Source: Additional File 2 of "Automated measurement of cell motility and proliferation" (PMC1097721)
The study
The authors built a system that images live cells in 384-well plates inside an incubated chamber, then outlines and tracks them by software. They use it to study how extracellular matrix coatings affect the motility and growth of human osteoblast-like cell lines.

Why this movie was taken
It shows MG-63 cells, a human osteosarcoma line, after trypsinizing and replating. Two wells play one after the other: first I04, coated with laminin (10 µg/ml), then J03, mock-coated plastic (medium without serum). The well name and scan number are printed at the bottom left. Imaging is brightfield with a 10× objective, without fluorescent markers. Green lines are automatic tracks joining successive centroids of outlined objects; segments are erased after 15 images (7.5 h). Tracks end when objects collide, and new ones start when they separate. Debris or surface marks can also be tracked. One image every 30 min, 118 h per well, played at 6 images per second. No scale bar.

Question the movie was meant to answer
How do MG-63 cells move over several days on each surface, and does their movement change or stay the same over time?

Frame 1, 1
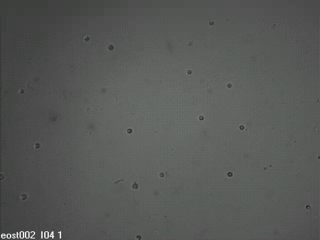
These MG-63 cells, from a human osteosarcoma, have just been stripped from their previous culture by trypsin and must rebuild their grip on a new surface, here plastic coated with laminin. In adherent cells generally, integrins bind matrix and link it through focal adhesions to actin. Arp2/3-driven actin polymerization then pushes out lamellipodia, while myosin II contracts the body and frees the rear. Laminin is usually bound by integrins such as α3β1 and α6β1, so the coating offers a specific foothold that the mock-coated well lacks, although cells can deposit their own matrix over days. The experiment asks whether that foothold alters how the cells crawl, and whether their movement holds steady as they settle and multiply.

At this first scan the cells have not visibly spread. About fifteen small, compact spheres lie scattered, their refractile rims marking thick, rounded bodies with no clear lamellae or elongated shape. Cortical tension probably still dominates over adhesion, and the frame cannot show whether the first integrin bonds have formed. Most cells sit many diameters from a neighbour, so early movement should be largely free of cell contact. Fainter specks and curved marks are probably debris or surface flaws. No tracks exist yet, so motility is still unmeasured.

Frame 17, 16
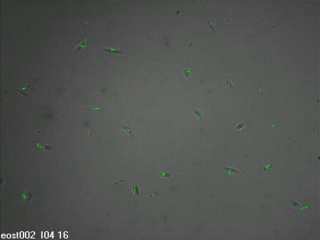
Over these 7.5 hours the MG-63 cells convert from suspended spheres into attached, polarized cells, and most of the change comes late. Nearly all stay round through the first two to three hours. A few turn oval by about scan 8, and one near the top left is a spindle by scan 11. The slowest, right of centre, is still round at scan 13 and flattens only by scan 16. This spread in timing suggests each cell recovers on its own schedule, probably as integrin clusters gain enough strength for actin protrusion to overcome cortical tension, with myosin II then drawing the body into a long axis.

Crawling has barely begun. Most tracks are about a cell length or less, and part of that is centroid shift from lopsided spreading. The clearest traveller, at lower right, moves inward after it elongates. The upper-left cell's early jump, made while still round, is probably passive drift or rolling. Stationary debris also carries short tracks, so small displacements are not proof of motility. No division is apparent.

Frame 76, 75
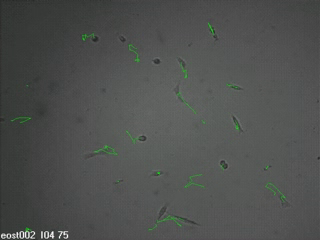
The MG-63 cells move from spreading into active crawling, but unevenly. Until about scan 26 most only lengthen in place; long paths appear from scans 36–46. The bottom-left cell stays near its landing site until scan 46, then travels several cell lengths inward by scan 55, while the left-edge cells sweep out wide loops. Several cells on the right stay as spindles near their starting points for most of the interval, and the central one moves off only after about scan 65. Probably each cell switches when adhesion turnover and front–rear polarity let protrusion outpace its anchorage.

Many cells also round up. The bottom-left traveller is compact at scan 55 and two-lobed at 65, and another paired body now lies right of centre; both suggest division, though contact between cells could look alike. The upper-left cell is round at scans 55, 65 and 75, so if it stayed round, ordinary mitosis is unlikely; weak adhesion or damage is possible. Cell number has risen little. Some straight track segments may be identity jumps at contacts.

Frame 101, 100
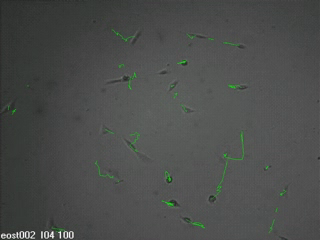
The MG-63 cells now combine crawling, reversible rounding and probable proliferation. The top spindle rounds at scan 79, re-spreads and stretches by 92, and is replaced by two cells by 96 that move apart. An elongated central body likewise resolves into two cells between 92 and 96. Division fits both cases, with daughters spreading before they separate, but cytokinesis itself is not visible and the central pair could be touching cells parting.

Rounding often reverses: the left-central cell is compact at 75 and spindle-shaped by 79, probably as integrin adhesions re-form and protrusion resumes. The right-hand doublet stays compact through 83, weakening my division reading; by 88 a compact body sits beyond a straight track segment, suggesting loose attachment and drift.

Motility remains uneven. The right spindle travels toward the doublet's former place, while its upper neighbour stays nearly anchored. Contacts and separations also break tracks, so short paths do not necessarily mean slow cells.

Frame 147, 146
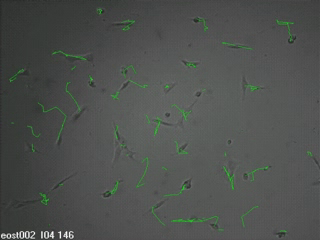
The MG-63 population is now clearly growing while its cells keep crawling: over these 23 h, visible cells rise from about twenty to over thirty. Division probably supplies much of this. The rounded wanderer at lower right re-spreads by 108, appears to become a compact doublet at 115–123, then gives way to spread cells by 131, as expected if mitotic rounding is followed by renewed integrin adhesion. The right-hand spindle rounds at about 110, is two-lobed at 115–116 and spreads again from 118. That order fits cytokinesis, but it shows mostly one outline by 123, so overlapping daughters and a failed division cannot be told apart. Cells also arrive across the edges, so the count is not a pure proliferation rate.

Motility persists without becoming uniform. Left-side cells cover several cell lengths by 146, while the lower-left cell crawls well in from the bottom edge by 111 and then mostly shuttles locally. Crowding brings more contacts: central spindles stretch, meet and part, with a cluster at 146. The upper-left polygonal track is probably centroid jumping among touching cells, not crawling.

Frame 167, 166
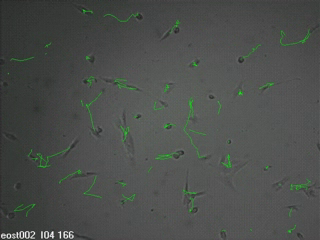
The MG-63 cells keep crawling as their density rises, with more than forty visible by scan 166, through some combination of division and arrivals from outside the field. Near the centre, one cell advances downward, compact at scans 156–159, then flattens into a spindle by 163. It probably loosened its integrin adhesions without letting go, then rebuilt them. Below centre, a round body beside a spindle at 163 becomes a tight doublet by 166, consistent with recent cytokinesis but also with two rounded cells touching.

The upper-right spindle rounds at 147 and stays compact through 166, about 9.5 h, while shifting several diameters and never resolving into two bodies. That is long for ordinary mitosis, so weak attachment or mitotic delay is more likely.

Contacts increasingly shape the paths. Left of centre, two spindles meet around 159 and lie aligned by 166, while neighbouring broad, flattened cells lengthen but barely travel, perhaps held by extensive adhesion. Motility therefore shows no obvious general slowdown, only continuing differences between cells.

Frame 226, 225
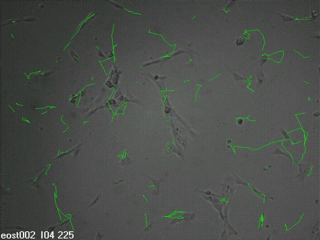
The MG-63 cells go from mostly separate crawlers to increasingly shared, contact-rich groups over these 29.5 h. By 225, spread cells form a chain through the centre, a lobed cluster above and left of it, and another group at lower right. Repeated encounters, and possibly daughters staying close, probably build these groups; brightfield cannot show whether cadherin junctions hold them. Crawling continues, and cells still trade places between scans.

Left of centre, a broad, flattened cell lets go and rounds within half an hour, at 169–170, into a sphere roughly 1.4 times as wide as other rounded cells. It stays round while spread neighbours crawl beneath it, is joined by a second round body at 189 and looks dark and granular by 197. If the body carried higher by 209 is the same cell, it stays rounded for about 20 h. So abrupt a start fits mitotic entry by a large, perhaps polyploid, cell followed by delay or damage, but no nuclear label tests this. Compact pairs on the right at 186 fit division, but overlap now makes growth hard to count.

The right-hand round body ending a long track has not moved since 166. A cell probably touched it and left, so the path is not its own.

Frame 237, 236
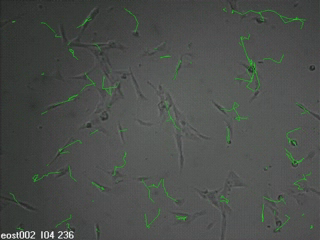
At about 118 h, the MG-63 cells on laminin still crawl and reshape, so groups are loose associations with moving members. A cell at the top of the central chain detaches by 229, bridges the gap by 230 and joins the left group by 234; contacts evidently break within hours. The lower-right group changes far less.

The lobed, granular mass above the left group stretches out by 227 and lies as elongated bodies by 229. It was several viable cells drawn together, which probably re-formed integrin adhesions as protrusion resumed; it says little about the large round body seen earlier lower down. On the flank of the central chain, a thin cell rounds at 230, is two small bodies by 231–232 and two thin cells by 234, fitting division, though overlap hides cytokinesis. The refractile cell higher in the chain stays compact through 235 without visibly dividing. Right of centre, a round body re-spreads into one spindle by 235, while the second spindle beside it is a neighbour that crawls in from 233, so this is recovery, not division.

Motility therefore shows no obvious late arrest, although density and contacts prevent a clean comparison with early speeds.

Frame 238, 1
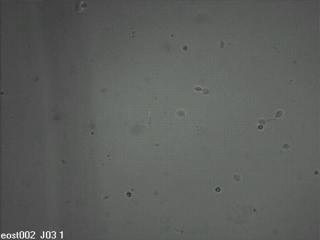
The culture starts over here: these are different MG-63 cells, freshly trypsinized and replated in the mock-coated well, so the laminin population has not rounded up or died. The cells again begin rounded and unspread, with about thirteen compact bodies and no clear lamellae or spindles. What differs is the foothold. Without added laminin, their integrins must probably bind proteins adsorbed from the culture medium, such as vitronectin or fibronectin if serum is present, or matrix the cells secrete themselves. That could delay spreading, but one scan cannot show it.

Several bodies are slightly oval and fainter than the dark-rimmed spheres, which could mean early flattening or just a different height relative to focus. A thin strand links two faint bodies on the right, perhaps a cell process or a debris fibre, and a dark sphere touches one of them. Two cells near the centre also touch, so separation in either place need not mean division. Starting numbers look similar or slightly lower than on laminin, so later counts need that baseline. No tracks exist yet.

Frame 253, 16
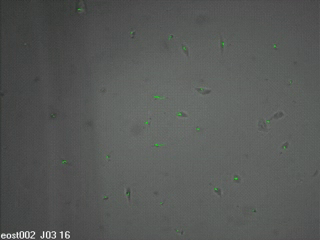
The MG-63 cells rebuild adhesion on the mock-coated plastic without obvious delay. By scan 16 most are spindles, teardrops or broad flattened bodies, so the uncoated start does not support the lag I suggested, though wells may differ in time since plating. Integrins are probably engaging adsorbed serum proteins or cell-made matrix. Dark-rimmed spheres generally fade before becoming angular, which favours early flattening for the faint bodies at scan 1. The lower-left cell holds its sphere until about scan 8 and is a spindle by 16.

One cell also probably divides. The upper right-hand cell, already flattened, rounds into a sphere by scan 10, furrows at 11, is two small bodies in contact at 12–13 and flattens again, still paired, by 16; that order and speed fit mitosis, and its persistent strand is probably a cell process. The sphere next to it spreads against its faint neighbour by 4–8, with a cleft between them. Rounding is not always division: the faint cell at lower right is a compact sphere by scan 4, then flattens again by 11–14. The central pair merges into one outline by scan 6, probably two cells lying together.

Crawling has barely begun; the longest tracks lie on debris.

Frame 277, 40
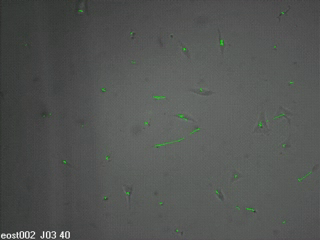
The MG-63 cells on mock-coated plastic keep strengthening their spread shape, but few go anywhere. Over these 12 h, spindles lengthen, the small rounded cell at lower right becomes angular, and the lower-left spindle splays into a forked end by scan 36. Probably actin protrusion is extending several fronts while adhesions, on adsorbed or cell-made matrix, still hold each body against myosin pull. Without one dominant front, reshaping produces little net travel.

The right-hand outlines separate around scan 28: their linking strand is lost, one becomes triangular and the other sends out several processes. Only two outlines are distinct, yet each stands where two bodies lay by scan 13, so neighbours or daughters probably overlap within them. No new division is evident; the thin cell at upper right, seen from scan 36, probably crawled in from beyond the edge.

The long straight tracks are probably identity jumps between debris or a nearby cell. On laminin, sustained paths appeared at scans 36–46, so slower onset here is possible but unproven with so few cells.

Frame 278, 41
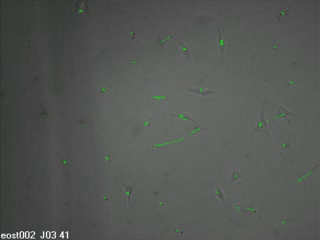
Over this half hour the MG-63 cells stay anchored, remodelling their edges without moving their bodies appreciably. The forked cell at lower left reaches a little further with its upper-left arm while its tail stays put, and the cell at far left now shows a thin process opposite its existing one. Both changes are small, but they fit actin pushing out at more than one end while integrin adhesions hold the body. The central spindles and the broad-based triangular cell on the right keep their places and shapes, with no rounding or division.

The new straight track at upper left is almost certainly not crawling: the faint body and the dark speck it joins were both already there one scan earlier, so the tracker probably swapped one for the other. This supports reading the other abrupt straight tracks as identity jumps. One scan is too short to say whether sustained migration is starting later here than on laminin.

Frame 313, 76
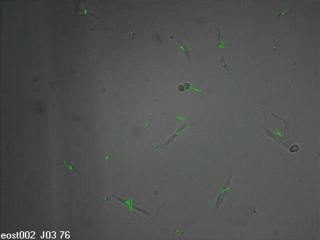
The MG-63 cells on mock-coated plastic now enter a wave of probable division before any sustained migration appears. The upper spindle, still stretched at scan 60, is a sphere at 62, a tight doublet at 64 and two separate spindles by 76. The lower-left spindle gives up its processes and rounds at 66, is a doublet at 67–68 and becomes two spindles lying end to end by 76. Cells generally dismantle adhesion complexes before and during mitosis [PMC6122981] and stiffen their actomyosin cortex, then daughters re-form adhesions and spread apart.

The central spindle is also a doublet at 64, then a lengthening body that may hold both daughters. Not every doublet is a division: at lower right, two cells that touched at 50 round up in turn, so the pair at 63 is simply those two, and only the extra lobe at 65–66 suggests that one divides. Likewise the spindle above the centre, which began as two touching cells, rounds into two bodies at 75–76. On the right, a compact doublet at 58 gives way to spread cells by 64, and a round body seen from 68 could be mitotic or loosely attached.

Net travel remains short. By scan 75 several cells on laminin had made long paths, so slower migration here looks likelier, but so few cells cannot prove it.

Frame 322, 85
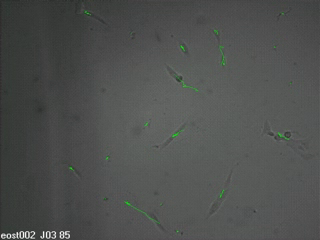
The MG-63 cells on mock-coated plastic now show their first convincing migration while probable divisions continue. Of the two lower-left daughters lying end to end, the rear one releases its upper-left end around scan 79 and by 82–83 has crawled more than a cell length to lie against its sister, which edges ahead in the same direction. Rear adhesions probably gave way under myosin II pull, leaving one dominant front.

On the right, the round body resolves into a small doublet at 77–78 and flattens by 80–82, favouring mitosis over the loose attachment I also considered. Two more rounded bodies appear beside it by 84, and one of them is replaced by two small bodies at 85, so another division is likely, but overlap hides lineage. A spread cell also enters from the right edge.

The upper-centre pair is three-lobed at 77–79: one of its two rounded cells probably divides and spreads as a spindle by 82, while the other stays round through 85. Because two cells lay there from the start, three lobes need no abnormal division; mitotic delay or loose attachment could explain the one still round. Most other spindles only reshape in place.

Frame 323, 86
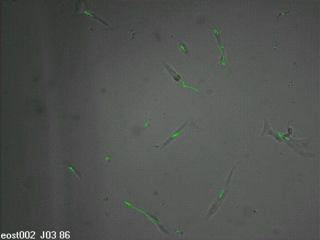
The fastest change is in the right-hand MG-63 group, where some cells re-spread within half an hour while another probably completes division. The two compact bodies beside the triangular cell at 85 are no longer distinct at 86. Spread, continuous cell material lies there instead, as expected if daughters rebuild integrin adhesions and push out actin-driven lamellae soon after mitosis. The larger round body beside them gives way to two smaller compact bodies in contact, consistent with cytokinesis. One of the earlier compact cells could instead have shifted next to it, because overlap prevents tracing each cell.

Elsewhere change is small. The lower-left sisters reach slightly further in their established direction, so their polarity appears to persist. The round body at upper centre remains against its spindle and shifts slightly along it, leaving mitotic delay and loose attachment both possible. The other spindles stay essentially anchored, so renewed spreading after division still does not amount to widespread migration.

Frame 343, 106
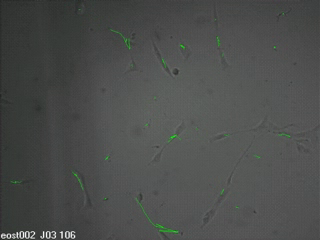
The MG-63 cells on mock-coated plastic now migrate more widely as daughters pull apart. The upper-left spindle travels more than a cell length, then turns downward and becomes a broad-fronted triangle by 106, probably because actin protrusion wins at a new front while myosin II retracts the rear. A right-hand cell reaches out by 96 and leaves the cluster by 106, trailing a thin strand.

The central spindle thins at its middle and resolves into two cells by 103–106, supporting my suggestion that it held two daughters; they stayed aligned for about 20 h after the doublet. The small upper cell rounds at 90 and is a doublet at 92–93 but one flattened outline by 96, so its daughters may overlap.

The lower-left sisters near the bottom edge together by 93, then part: from about 97 one crawls back the way it came and is compact by 106, while a cell lying below is probably the other. The round upper-centre body stays round, some 15 h after it rounded at 75–76, and slips off its spindle's tip. Ordinary mitosis is now unlikely; mitotic delay, weak attachment or damage fits better.

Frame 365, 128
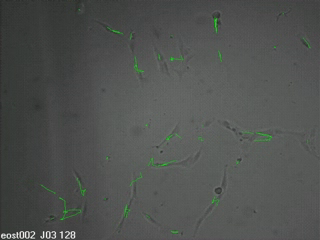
The MG-63 cells on mock-coated plastic go through a second wave of probable division, about a day after the first. The central sisters that formed around scan 64 divide almost together: the upper is a doublet at 112, the lower at 113, and spread cells replace them by 117. A lower-left sister formed at 67 is a doublet at 110. At upper centre, the lower of two spindles lying end to end, probably from the division at 77, rounds at 123, is a doublet at 124 and lies beside the other by 128. These give cycles near 21–24 h, but a daughter of the upper spindle, formed at 64, rounds only at 125, so timing varies. The upper-left triangle (117), a spindle nearer the left edge (113–114) and the cell that left the right cluster (121) pass through similar compact pairs.

Migration continues between these pauses; the far-left cell crawls several lengths inward. The long track between the central sisters is an identity jump.

The round upper-centre body, compact since 76, breaks into small dark lobes at 112, then flattens into granular, spreading material by 121–124. So about 18 h of rounding ended with at least part of it alive and adherent, which fits mitotic delay and abnormal cytokinesis, though partial fragmentation is possible. A lower-right body, round from 112 through 128, looks delayed or weakly attached.

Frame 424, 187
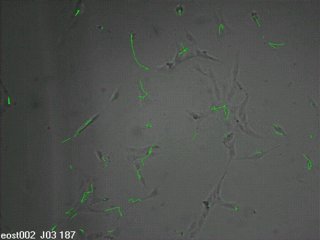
The MG-63 cells on mock-coated plastic now grow into a contact-rich network without stopping their movement. Counts rise from roughly thirty to more than forty over these 29.5 h, through division and arrivals from the edges. On laminin more than forty were visible already at 166, but that well also started with more cells, so this is not clear evidence of slower growth.

Probable divisions continue: compact pairs appear in the right-hand chain at 148 and 158, and spread cells lie there by 167. Compact bodies also form in the upper-centre group around 172–177, some 24–26 h after its doublet at 124. That fits the suggested cycle, though one there was already compact at 158.

The chain reaching the right edge breaks up by 177, while cells link end to end from upper centre downward. Adhesions and contacts evidently turn over within hours. The left-central spindle, anchored through 167, extends a new arm from about 169 and by 181 has withdrawn its old one, apparently beside a neighbour, so it reorients without travelling far.

Compact bodies persist along the lower-right spindle through 187; if they derive from the one that rounded at 112, mitotic delay, weak attachment or damage is likelier than ordinary mitosis.

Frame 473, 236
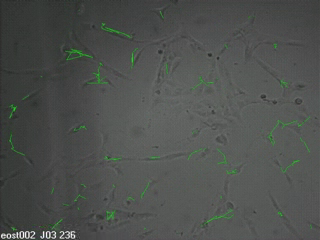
The MG-63 cells on mock-coated plastic keep crawling and regrouping to the end, about 118 h, while filling formerly empty ground. The left-central spindles advance inward and link end to end by 195, then give way to a changing set of cells. The upper-centre group also opens and re-forms, with thin cells arching across its top by 236. Below centre, cell material becomes a long, taut strand between 212 and 236, probably stretched as actin-driven ends pull against persistent adhesions.

Proliferation probably continues. A sphere above the left-central cluster at 203 is replaced by spread cells by 212, fitting mitosis. Rounded bodies recur at different scans across the centre, so divisions may be losing synchrony, and I can no longer test the 24 h cycle. Small dark bodies still there at 236 could be mitotic, loosely attached or dying. The lower-right compact bodies last through 212, favouring damage.

Neither surface shows late arrest. Sustained crawling seemed to begin later here, but crowding, tracker jumps and one well each prevent attributing that to laminin.

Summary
Replated MG-63 cells rebuild adhesion before they travel. In general, integrins anchor the cell, actin polymerization extends its edges, and myosin II pulls the body and frees the rear; none of these is labelled here. On both surfaces, rounded cells became mostly spindles or flattened bodies by scan 16 (7.5 h). On laminin, sustained paths appeared around scans 36–46 (17.5–22.5 h), though many cells were still anchored. More than forty cells were visible by scan 166 (82.5 h), through probable division and arrivals. They formed groups whose members still traded places by 236 (117.5 h).

On mock-coated plastic, one cell probably divided as early as scans 10–13, but most cells reshaped in place until a wave of rounding and probable division at scans 58–77 (28.5–38 h). Convincing migration followed from about scan 79 (39 h), when one lower-left daughter released its rear and crawled up to its sister. A second probable division wave came at scans 110–125 (54.5–62 h), then a shifting, contact-rich network lasting to 236. Crawling, rounding, re-spreading and regrouping thus ran side by side.

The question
The movie answers this partly. On both surfaces, movement changes over time: cells spread with little travel (scan 16), begin crawling unevenly, and continue without an obvious late arrest (laminin 166 and 236; mock 236). Individual cells alternate between anchorage, travel and rounding. Sustained crawling seemed to start later on mock-coated plastic, where most cells were still nearly anchored at 86, whereas several laminin cells had long paths by 75. One well each, few early cells and possible differences in time since plating prevent attributing this to laminin. Debris tracks, identity jumps and crowding also mean that average speeds cannot be judged by eye.

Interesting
1. On mock-coated plastic, the central sisters formed around scan 64 became doublets at 112 and 113, half an hour apart. A lower-left sister formed at 67 was a doublet at 110, and an upper-centre cell that divided around 77 gave one at 124. This suggests a 21–24 h cycle with similar timing in sisters, but a daughter of the upper spindle took about 30 h to round. Confidence is moderate, since few lineages were traceable and some doublets were simply two neighbours rounding together. A FUCCI reporter with nuclear lineage tracking would test it.

2. Some bodies stayed compact far longer than ordinary mitosis: the upper-right laminin cell from 147 through 166, a large laminin cell left of centre from 170 for perhaps 20 h, and an upper-centre mock cell from 76 to 111. The last broke into small lobes at 112 and then re-spread at least in part, so prolonged rounding need not be death. Mitotic delay, weak attachment or damage could explain the others. The persistence is convincing, the cause uncertain. Histone–GFP with a viability dye would distinguish them.

3. On mock-coated plastic, wider migration followed the main division wave, and the first clear migrant was a daughter about 6 h after its probable division. Division might reset adhesion and polarity, or accumulating cell-made matrix might permit travel. Confidence is low, because the early division at scans 10–13 was not followed by travel. Blocking division, or plating fresh cells on matrix left by earlier cells, would separate these.

